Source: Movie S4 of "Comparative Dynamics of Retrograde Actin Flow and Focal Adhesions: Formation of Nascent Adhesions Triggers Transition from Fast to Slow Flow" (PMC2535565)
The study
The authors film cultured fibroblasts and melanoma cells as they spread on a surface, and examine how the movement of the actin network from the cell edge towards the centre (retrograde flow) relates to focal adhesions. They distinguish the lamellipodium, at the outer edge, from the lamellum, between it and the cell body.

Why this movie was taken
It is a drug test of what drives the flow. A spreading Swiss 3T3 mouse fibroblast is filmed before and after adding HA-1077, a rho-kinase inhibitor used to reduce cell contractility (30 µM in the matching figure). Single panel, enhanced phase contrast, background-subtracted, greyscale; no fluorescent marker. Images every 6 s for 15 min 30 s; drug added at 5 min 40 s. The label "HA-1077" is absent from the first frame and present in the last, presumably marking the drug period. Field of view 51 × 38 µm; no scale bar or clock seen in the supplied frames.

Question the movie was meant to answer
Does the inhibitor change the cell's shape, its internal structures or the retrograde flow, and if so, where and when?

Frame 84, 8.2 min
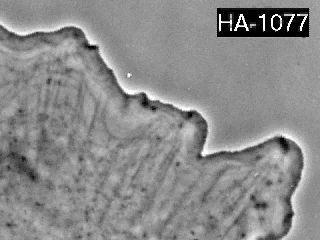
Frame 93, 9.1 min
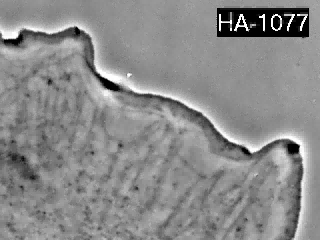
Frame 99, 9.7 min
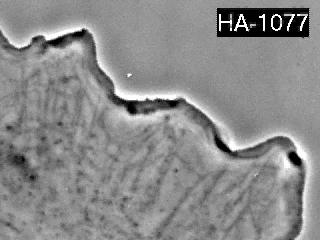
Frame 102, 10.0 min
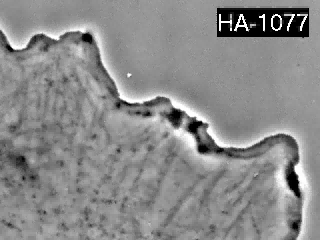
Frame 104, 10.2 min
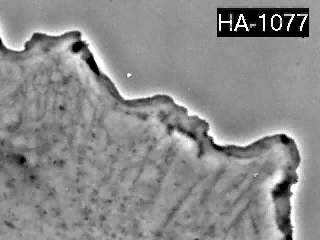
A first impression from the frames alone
Lamellipodial detachment travels along the rim, and whole spans collapse where two fronts meet. The frames show folds running along the rim at about 6–11 µm/min (speeds from the notes) with smooth lamellipodium reforming behind them. Fronts eroding a span from both sides come before collapse of the middle margin near 9.7–10.0 min. At 12.6–12.7 min two folds approach through the inner bay, and the stretch between them becomes one ridge about 12 µm long within seconds. Ruffles and lateral protrusion waves are known in spreading cells. Collapse triggered by converging fronts is less familiar and looks like load passing between failing adhesions. That mechanism is inference. An excitable actin wave, in which two fronts meet and annihilate, is an alternative.

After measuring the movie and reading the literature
Folds running along a cell's rim meet and vanish
In one drug-treated fibroblast, folds of the thin cell rim run sideways at about 6–13 µm per minute and end in both of the two long head-on meetings followed, but two meetings cannot show that meeting makes the rim collapse, and nothing in the movie shows whether the rim lets go of the surface.

What could not be tested comes first. Nothing in this movie reports contact with the surface, so 'detachment' and 'load passing between adhesions' are open. And there are only two long head-on meetings, in one cell, too few for the shuffle the claim needs.

What is seen: the thin rim repeatedly folds up and grows back, and the folding travels sideways. Unwrapping the rim gives continuous tracks, at about 6–7 and 6 µm/min in the first meeting, 9 and 13 in the second. In 2 of 2 meetings both fronts end (frames 101 and 129) and smooth rim returns. But by eye at least three other fronts fade with no partner, so ending at a meeting is not special evidence of annihilation.

Does meeting cause collapse? The evidence is mixed. The first meeting closed 6–7 frames before a straight-line forecast, the second 1–2 frames before. The 'sudden' second ridge was mostly two existing folds; about 3.5 µm was new. Sudden spans of at least 2.5 µm lay between two folds in 3 of 10, 1 of 6, 2 of 6 and 1 of 3 cases at four thresholds, only slightly above the share of all new spans. A point 0.8–1.6 µm from a fold gains nothing from a second fold 6–12 µm away (0.061 against 0.08–0.09), but a point within 0.8 µm does (0.328 against 0.21–0.27). Busy stretches of rim could explain that. The first jump of meeting 1 was one-sided, with its partner 9–15 µm away, and may reflect local shape.

Folds travelled before the drug too, so HA-1077 is not needed for travel; both long meetings fall after it, so an effect on reach stays possible. No meeting was seen in 5 sister movies, but these were too short, too narrow, or of other cells or surfaces.

The source paper says lamellipodium dynamics were unaffected; its Fig. 1D kymograph runs perpendicular to the edge and cannot show sideways travel. It links ruffling to new adhesions.

Sideways edge waves are known (review). The nearest paper opened reports fibroblast dorsal ruffles moving at 7.2 µm/min, 79% of meetings ending in annihilation; dorsal ruffles in mouse fibroblasts are largely independent of contractility. What remains is a rim example, with a hint, clear in 1 of 2 meetings, that oncoming folds speed up.

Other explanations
1. Convergence triggers collapse by load passing between failing adhesions (first reader). For: meeting 1 closed 6–7 frames early, meeting 2 1–2 frames early; folding chance at 0–0.8 µm is higher with a second fold within 12 µm. Against: at 0.8–1.6 µm no help from a fold 6–12 µm away; most sudden spans are not two-sided; the first jump of meeting 1 (f98, 3.8 µm) was one-sided with the other front 9–15 µm off. Triggering of any kind about 15%; the adhesion-load version is untested, about 7%.
2. Excitable actin wave with true annihilation. For: fronts end in 2 of 2 meetings; similar ruffles annihilate. Against: at least three fronts also end alone, so ending at a meeting is not diagnostic; annihilation does not prove excitability. About 40% as mechanism beneath the best description.
3. Geometry: the f98 jump crosses the flat span between inner bay and middle corner, so shape may have set it. Not tested. About 35% for meeting 1.
4. Artefact. Motion is followed by eye over tens of frames; halo breaks corrupt 36–41 µm. Under 3%.
5. HA-1077 needed. Against: folds travel before it. The two long meetings are both after it, in 1 cell, so an effect on reach is not excluded. About 20%.

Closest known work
Nearest opened: PMC4289068 (passages), circular dorsal ruffles on fibroblasts. Same: sideways travel at 0.12 ± 0.03 µm/s (7.2 µm/min, within the range here), point starts splitting in two, 79% of meetings end in mutual annihilation, one pair vanishing about 12 µm before contact. Differs: dorsal ruffles between nucleus and edge, no ROCK inhibitor.
PMC10332813 (passages), review: lamellipodial protrusion and retraction may travel laterally along the membrane (citing Döbereiner 2006, Machacek & Danuser 2006, Barnhart 2011/2017, none opened); annihilation need not mean excitability.
PMC3080874 (passages): dorsal ruffles in mouse fibroblasts largely independent of contractility (Y-27632, blebbistatin).
PMC3086868 (abstract only): adhesion strength changes keratocyte edge behaviour.
Left as new: two meetings at the rim itself, in one 3T3 cell under HA-1077. The decisive primary papers on lateral edge waves were not read, so even this may be in print.

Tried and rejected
First contour leaked into bright halo; peeled back in a check, breaks remain at 36–41 µm. Threshold 75 fails. Polar trace of S5 saturated at the search limit, not used. S1 trace noisy at filopodia; used only for absence of dark folds. My first report said a second fold beyond 6 µm gives no help and that meeting 2 shows no acceleration; rereading checks, both were too strong and are withdrawn. No formal additive model of two independent fronts was fitted.

